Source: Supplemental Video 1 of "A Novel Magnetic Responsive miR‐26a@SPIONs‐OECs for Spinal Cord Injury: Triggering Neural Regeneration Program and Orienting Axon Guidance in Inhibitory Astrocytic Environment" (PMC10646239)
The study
The authors load cultured primary olfactory ensheathing cells (OECs, glial cells of the olfactory system) with superparamagnetic iron oxide nanoparticles (SPIONs), with or without a microRNA plasmid, and test how the cells behave in an external magnetic field, with a view to transplanting them into the injured spinal cord.

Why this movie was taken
It is one of two live-imaging movies of OECs in culture made to compare control OECs with SPION-loaded OECs in the magnetic field. The cells carry mCherry delivered by lentivirus (red), which labels the cells and does not report the particles. The frames show a single red channel on black. The caption does not say which group this file shows; by order it is probably the control, but this is unsure, as is whether the control was also in the field. Field direction, frame interval, total duration and scale are not given for this movie, and no clock or scale bar is visible in the two frames seen.

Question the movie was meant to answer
How do the shape and position of labelled OECs change over time under this condition?

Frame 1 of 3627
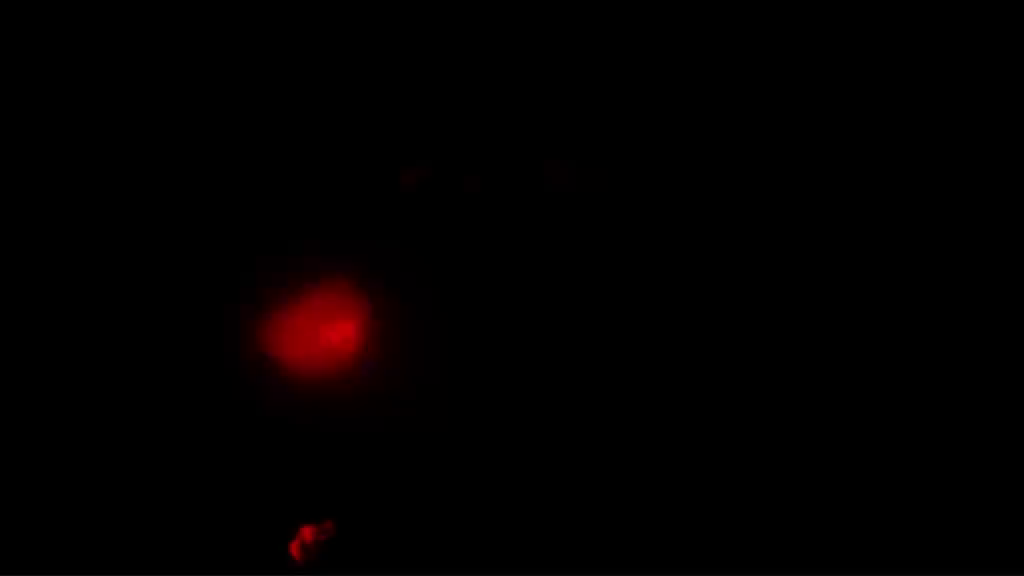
Olfactory ensheathing cells are the glia that wrap olfactory axons and accompany them from the nasal lining into the olfactory bulb. In other culture work they spread into spindle or flattened shapes and crawl by extending actin-rich lamellipodia and processes; active myosin II is more concentrated at the leading front than at the rear, and blocking it at the front makes the front collapse (PMC5498622). This motility is part of their appeal for spinal cord repair. The study asks whether cells carrying iron oxide particles can be steered by a magnet; in earlier work particle-loaded ensheathing cells gathered toward one (PMC3709706). A field pulling on the particles would have to bias crawling or overcome adhesion. This file is probably the unloaded control, so it should mainly show the cells' own behaviour.

At the start, one strongly mCherry-expressing cell, or possibly a tight clump, is compact and blunt, with no process resolved. The blurred margin, beside a sharper small labelled piece nearby, suggests that the body stands above the focal plane and is poorly spread, although glare could hide thin processes. Its brighter off-centre patch is probably thicker cytoplasm or accumulated mCherry; it cannot be read as particles. The small irregular piece could be part of another cell or a cell fragment. Unlabelled neighbours would be invisible, and one frame cannot show movement.

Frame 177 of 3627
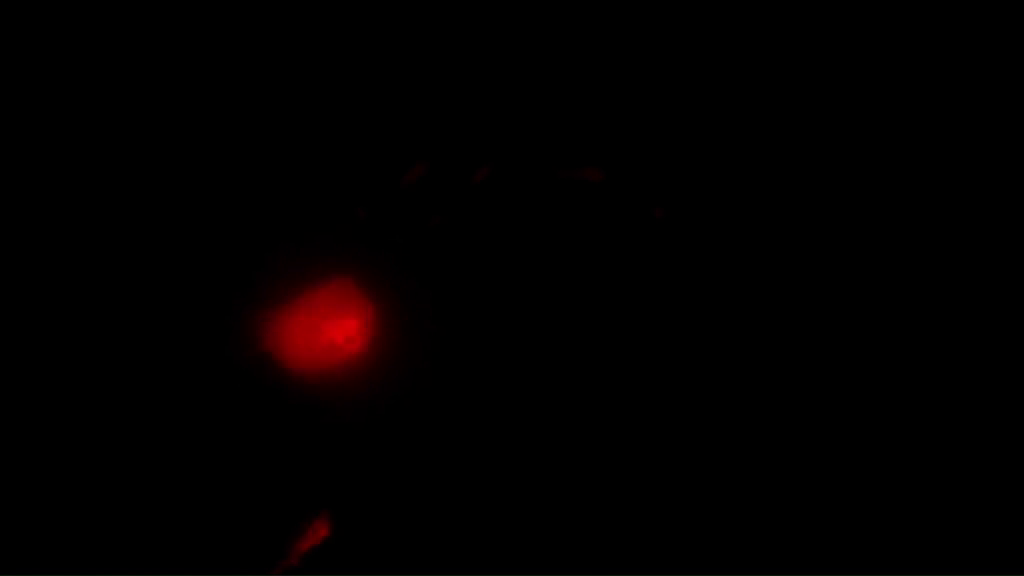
The small labelled piece now behaves like a living, motile olfactory ensheathing cell, so the earlier idea that it might be a fragment looks wrong. It first slowly loses its side arm and straightens from an irregular, bent shape into a spindle, while the far end creeps away from the large bright body. Then, within the last few frames, it lengthens abruptly at both ends: a thin process reaches away from the large body, and the opposite end also pushes a short way toward it. This is elongation rather than travel in one direction. Actin-driven protrusion, with withdrawal of the side arm, is the probable mechanism. Its mCherry peak roughly halves as it lengthens while the large body keeps its brightness, perhaps because the cytoplasm thins, though focus could contribute.

The large body keeps its place and blunt outline, which fits a poorly spread cell or clump with little net traction. Several dim, elongated neighbours, one with a fine process, are probably weakly expressing cells; their sharper outlines may reflect focus. Two cells behaving so differently argue against a shared drift, but one elongating cell cannot reveal a magnetic pull.

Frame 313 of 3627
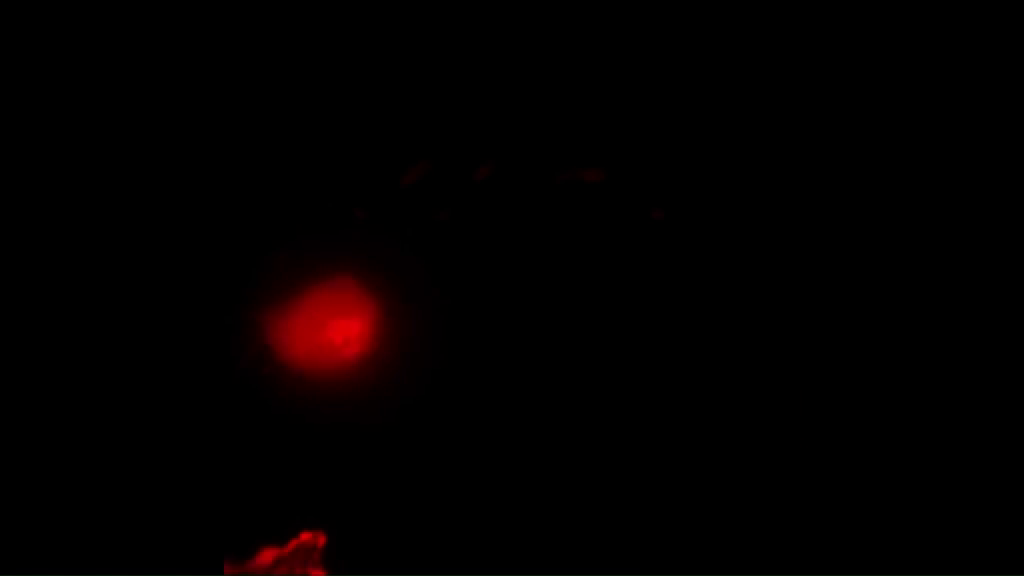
The motile olfactory ensheathing cell gives way to a broad, ruffled front at the border of the view. Its spindle stretches to the border, and a lobed, brighter front appears there while the spindle still has its full length. Only afterwards does the end nearest the large body fade, draw back a little and vanish, leaving the lobes. The order suggests either one cell whose cytoplasm drains from a withdrawing end into a re-spreading front, or a second, larger cell arriving and overlapping a spindle that thins below detection; the border hides which. The brief overall dimming midway also affects the large body, so it is probably an exposure change, but the lost end stays gone once the signal recovers.

The lobed front then pushes toward the large body, widening into a fan with a thick, knobbly rim and thin veil behind. Because mCherry fills the cytoplasm, the bright knobs are probably ruffles or folds rather than particles.

The large body and dim neighbours barely move. Loss of one end and protrusion of another within a small area suggest local crawling rather than a steady, shared pull.

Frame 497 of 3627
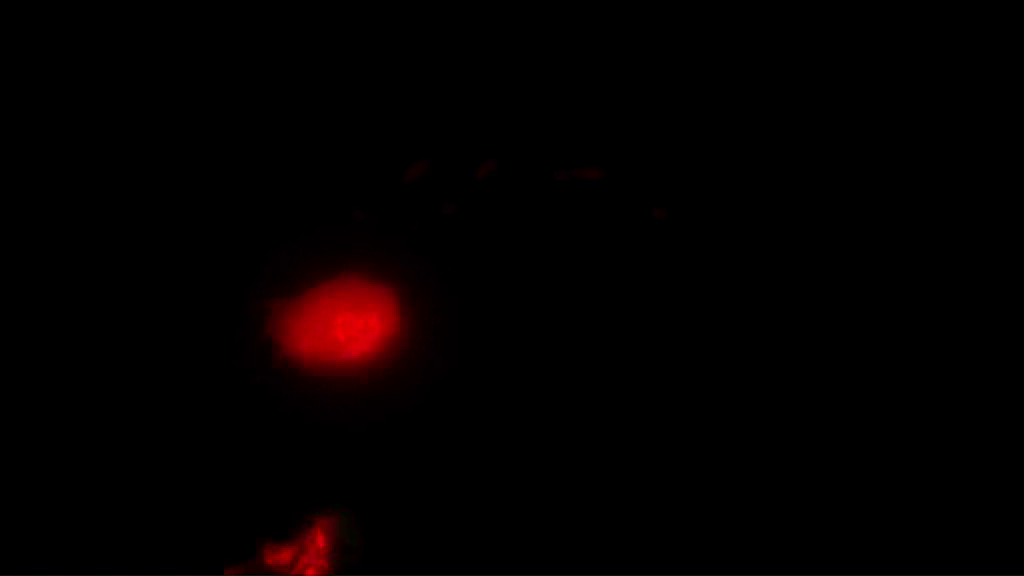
The ruffled olfactory ensheathing cell front at the border advances, stalls and then starts to collapse, a protrusion-retraction cycle. The knobbly rim first pushes toward the large body and slightly sideways, while a second bright lobe rises from the border beside it. The lobes then merge into one dense mass while the trailing veil narrows, and by the end this mass has dimmed and drawn back, with another mCherry-rich lobe beside it. Probably the front lost firm adhesions or its actin support. In other cultures of these cells, blocking actin assembly or myosin II at the front makes it collapse (PMC5498622), so collapse need not mean stronger contraction; mCherry cannot tell these apart. The hazy edge at the tip suggests it lifted off the dish, though focus may contribute.

The large body is less inert than earlier notes suggested: one side slowly bulges outward while the opposite edge barely shifts, and its bright patch moves with the bulge. This is probably slow spreading or polarisation rather than whole-cell travel. Both cells initially gain ground sideways in the same direction, but only the border cell reverses, and the dim neighbours show little displacement, so a common magnetic pull is not evident.

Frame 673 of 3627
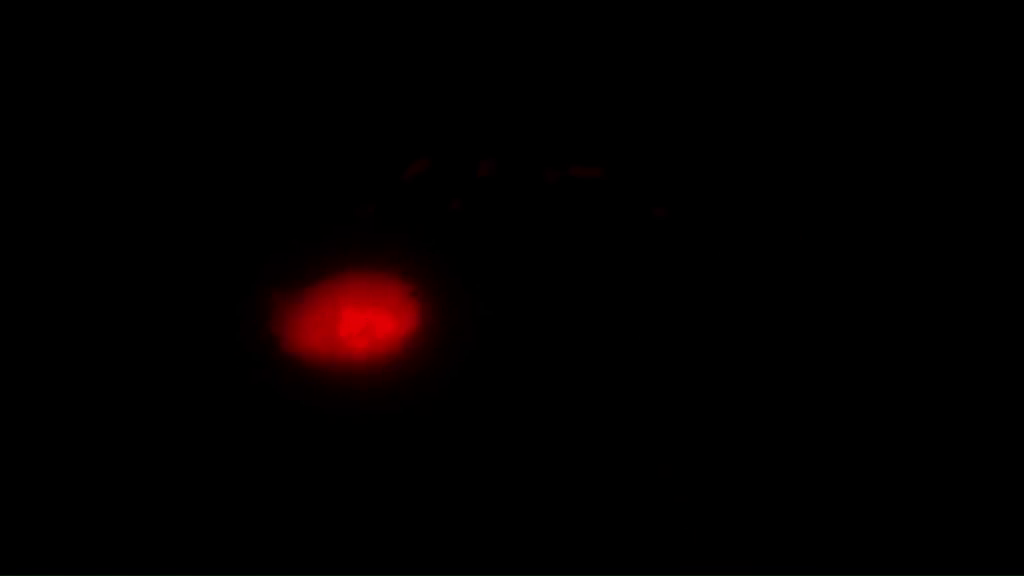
The border olfactory ensheathing cell completes its retreat. Its lobed front pulls back, briefly shifts sideways, then shrinks to a dim remnant and leaves the view, going away from the large body. This continues the collapse and fits a front that no longer holds its adhesions, but the label does not show whether contraction or loss of protrusion drives it. Because the cell leaves the view, its final shape and path are unknown.

The large body keeps spreading on one side. That edge advances slowly, then further late in the interval as it becomes uneven, while the opposite edge hardly shifts, so the body lengthens more than it travels. Its bright patch moves the same way, probably thick perinuclear cytoplasm repositioning behind new adhesions. Brief intruding views show an unrelated cell with thin processes, apparently in another field, so the body's disappearance there is not biological.

Among the dim neighbours, some shift slightly, in differing directions, and others stay put. With the border cell retreating against the body's advance, independent motility explains this better than a shared pull.

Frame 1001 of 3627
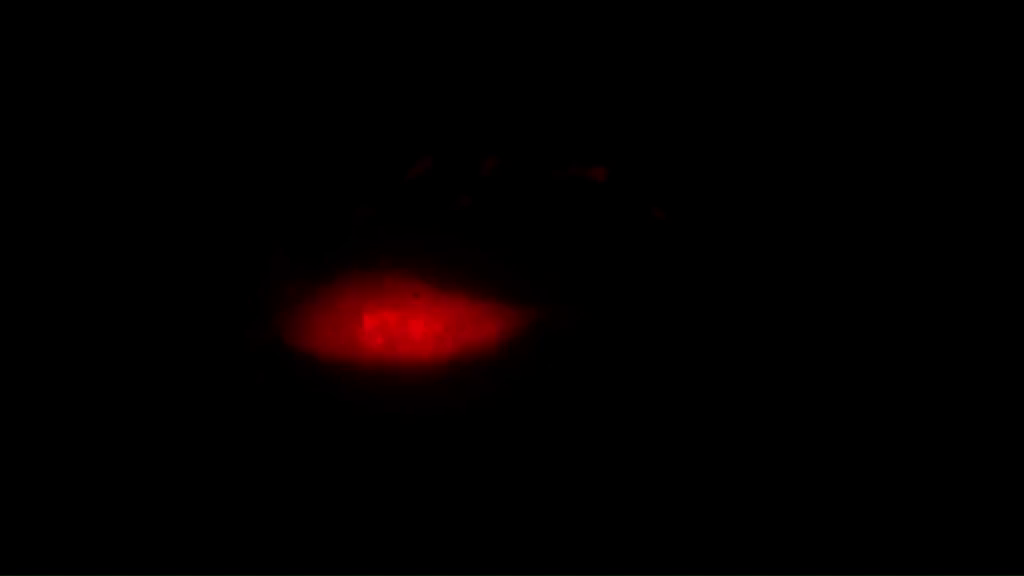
The large olfactory ensheathing cell now polarises strongly, turning from a blunt oval into a tapered spindle. Its front first creeps out as a rounded bulge. A faint process then appears ahead of it, and within about 30 video frames the body fills in behind this process and tapers to a point; afterwards it lengthens more slowly. The rear margin thins and draws in during the same brief step, but moves only about a fifth as far as the front over the interval, so this is mostly elongation. Probably actin-driven protrusion gained firm adhesions at the front while the rear partly let go. The mCherry-rich patch dims and resolves into a few clumps as the cell's area grows, as expected if thick cytoplasm is stretched thinner. One coordinated taper favours a single cell over a clump. The cell edge passes a nearly stationary dark spot, which may lie outside the cell, so it is not evidence of particles.

One dim neighbour gathers into a compact end with a thin trailing tail, facing the same way as the large cell's tip. Others barely shift or turn in place. This shared orientation weakens the earlier case against a common cue, but the unequal responses still fit independent motility.

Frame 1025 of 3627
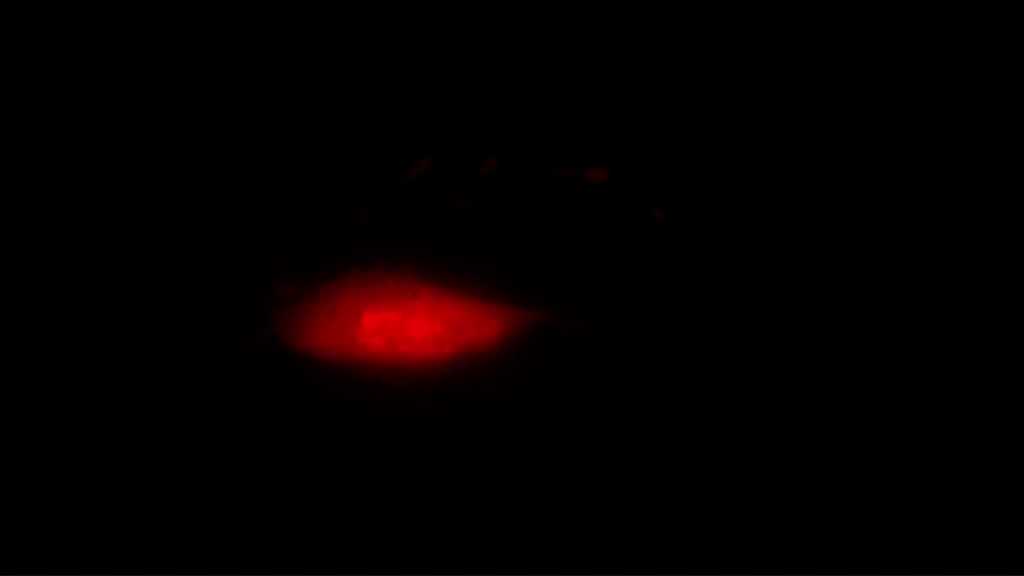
The large olfactory ensheathing cell holds its new polarised shape over this short interval. Its pointed front, anchored rear and tapered flanks all stay within the flicker between frames, and the faint process ahead of the tip is not clearly longer. The rapid sharpening was therefore not the start of steady fast travel. Front adhesions and cortical tension are probably balancing protrusion for now, and the persistence of the taper argues against a momentary distortion.

The mCherry-rich patch turns smooth for a moment as the whole cell brightens, then the same clumps return in the same places. The smoothing is therefore exposure flicker, while the clumps probably reflect a stable structure in the thick part of the cell, perhaps cytoplasm around the nucleus, and not material streaming into the front.

The tailed neighbour's compact end looks slightly rounder while its tail remains faintly visible, but it does not advance. The other dim cells stay essentially in place, so no shared displacement appears, though the interval is too brief to exclude a weak, slow magnetic bias.

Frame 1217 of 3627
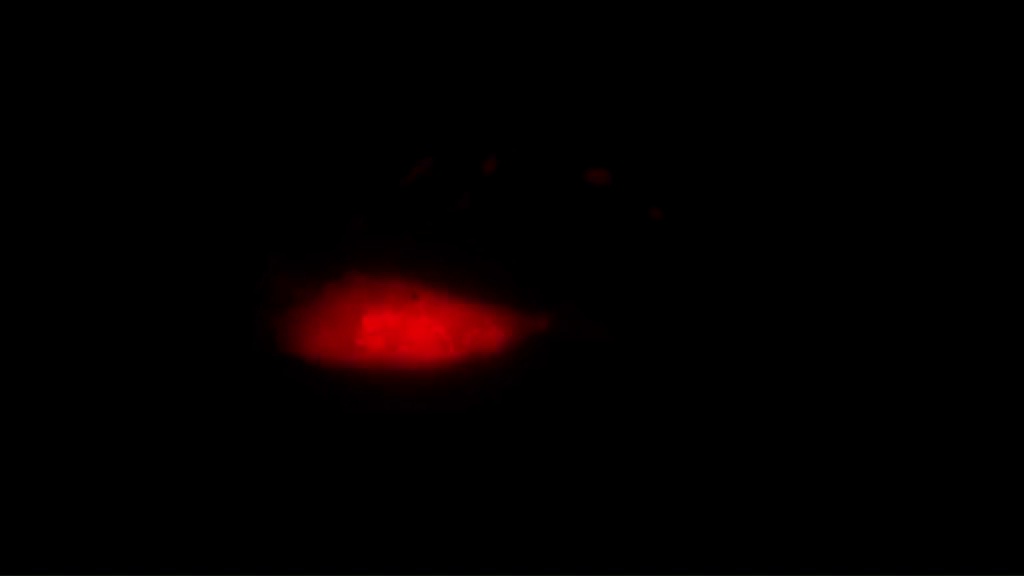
The large olfactory ensheathing cell consolidates its front instead of travelling. The once-faint process at its tip gains mCherry signal early in the interval and becomes a short, distinct nub, with a very dim extension ahead by the end. Cytoplasm is probably filling a protrusion that has kept its adhesions, although better focus could also sharpen it. The rear hardly moves, so it probably remains anchored. The body and tip shift slightly sideways, perhaps through uneven adhesion along the two flanks; this shift is too small for the still dark spot to show whether it belongs to the cell.

The tailed neighbour loses its trailing process: the tail shortens to a separate dot, then disappears, while the compact end scarcely advances. This suggests rear retraction, though the tail may simply have thinned below detection. Another dim neighbour becomes longer and thinner, and a very faint one changes its orientation. These separate shape changes, without matching displacement, still favour local cytoskeletal activity over a common pull.

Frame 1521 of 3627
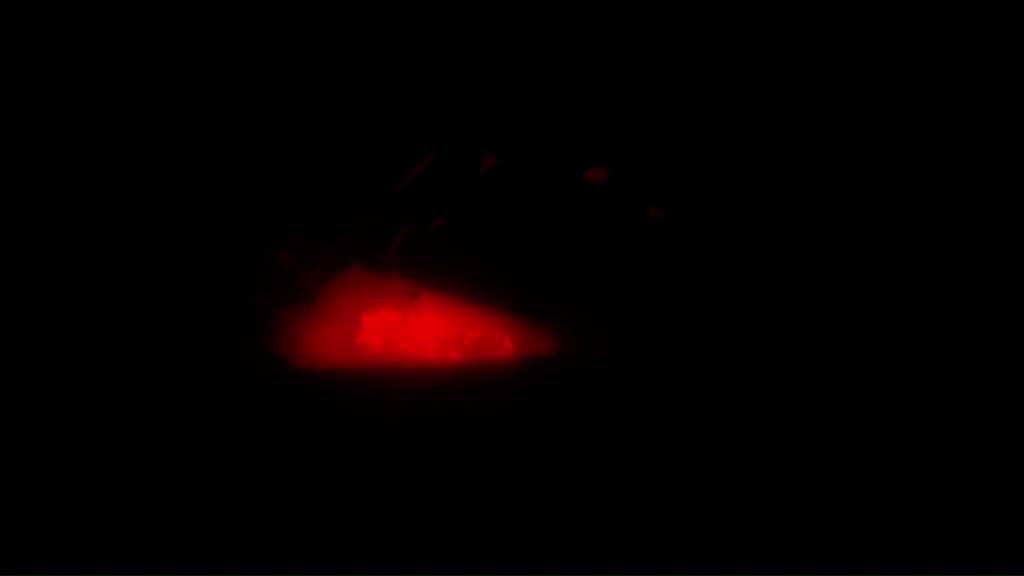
The large olfactory ensheathing cell remodels into an angular wedge while staying largely in place. Its rear-side shoulder gradually sharpens into a corner, with a notch deepening between it and the anchored rear, and the opposite flank flattens. Straight or inward-curving edges between corners suggest actomyosin tension strung between a few strong adhesions. Later, the narrow nub at the front gives way to a broader tip that swings toward the flattened flank and advances slightly, so the nub was not a lasting process. Probably a wider protrusion beside it took over. The mCherry-rich patch reaches a little forward while its rear edge holds, which supports stretching rather than travel.

Two dim neighbours lengthen along a similar oblique axis, and a small faint one creeps toward the large cell. A thin spindle appears late beside the shoulder, perhaps a neighbour emerging from glare or a process. The neighbours' shared axis could reflect a common cue, but differs from the large cell's, and two others stay put, so no uniform pull is evident.

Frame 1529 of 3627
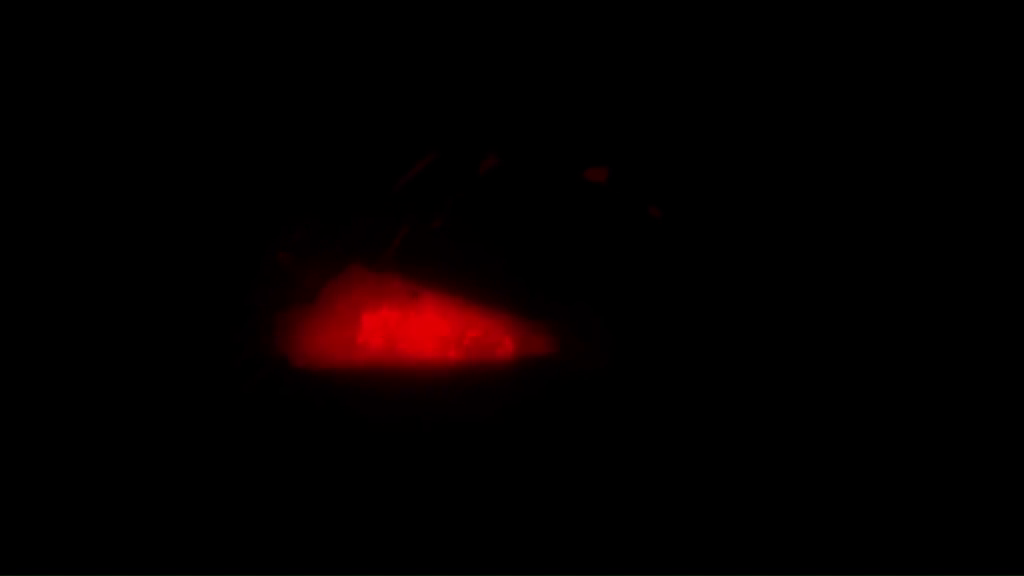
The large olfactory ensheathing cell keeps its angular wedge over this very short interval: its shoulder corner, rear notch, flattened flank and broad tip all hold their places. The slow remodelling seen before therefore has no visible continuation here, as expected if adhesions at the corners still balance cortical tension. The small bright clumps near the front sharpen slightly but do not advance, so they give no evidence of cytoplasm flowing forward or of particles being drawn that way.

The thin spindle beside the shoulder persists in the same place and orientation, so it is a real structure rather than a momentary flicker, though it still could be either a neighbouring cell or a process. The dim neighbours show no clear displacement, and their slightly different outlines are within frame-to-frame variation. This stillness is too brief to test for a weak magnetic bias.

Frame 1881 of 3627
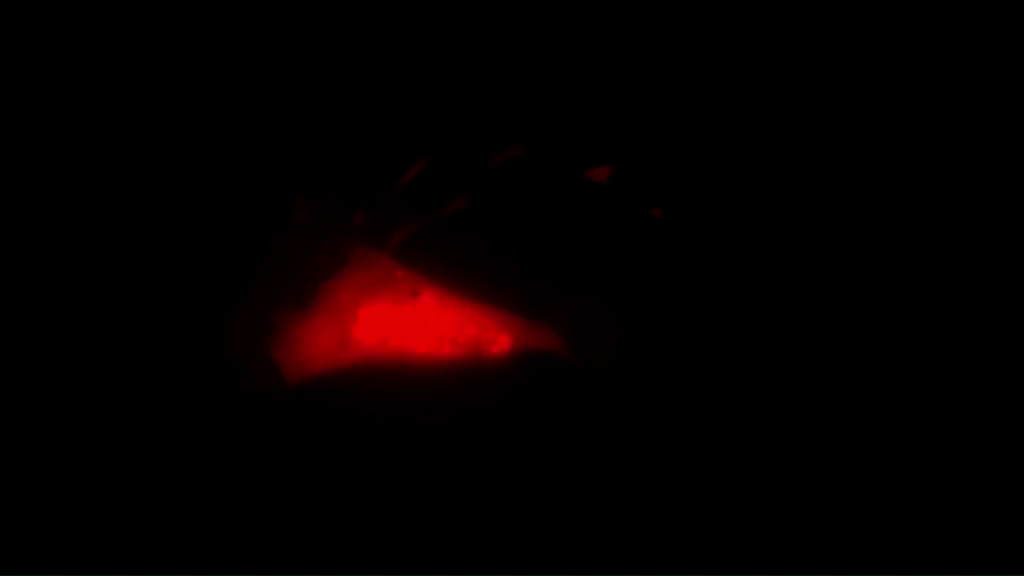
The large olfactory ensheathing cell resumes remodelling, stretching between three corners while its body stays put. Its shoulder climbs steadily outward; the rear corner on the flattened flank pushes away in almost the opposite direction, mostly in the second half, and the front tip gains a little length and sharpens. The flattened flank bows inward between its ends, as expected if actin protrusion builds adhesions at the corners while actomyosin tension draws in the unattached edge. The mCherry-rich patch looks more uniform and its rear edge creeps backward, so cytoplasm is not being carried forward, although saturation hides detail.

The spindle beside the shoulder moves outward, thickens, and becomes joined by a thin strand to a small body moving away from the large cell. This favours a neighbouring cell, or two in contact, over a process of the large cell. One far neighbour lengthens and shifts toward the front side, another shortens, and a third stays put. Protrusion in opposing directions, with such mixed neighbours, fits self-driven spreading better than a uniform pull.

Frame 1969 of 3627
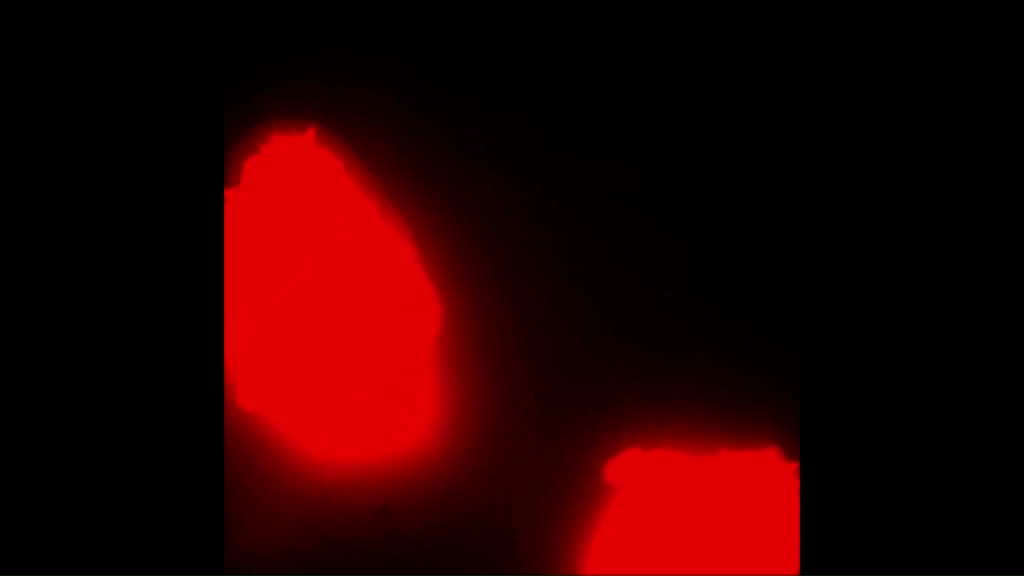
Before the view changes, the large olfactory ensheathing cell keeps extending its shoulder while its rear corner and front tip stay put. The shoulder creeps outward and becomes a blunt lobe with a small notch on its front side, probably a local lamellipodium adding adhesion beyond the old corner. The neighbouring spindle loses its visible link: the strand and the part nearest the shoulder fade, but the far body stays in place as a compact cell. This looks like rear retraction, or thinning below detection; the missing part could also be hidden in the large cell's glare. The other neighbours barely move, so no shared pull appears.

The two very bright masses then replace every cell at once, too abruptly for spreading or migration. They are probably OECs in another field, or at another magnification or exposure, so they must not be read as growth, fusion or magnetic attraction. Saturation hides their interiors, so single cells cannot be told from clumps.

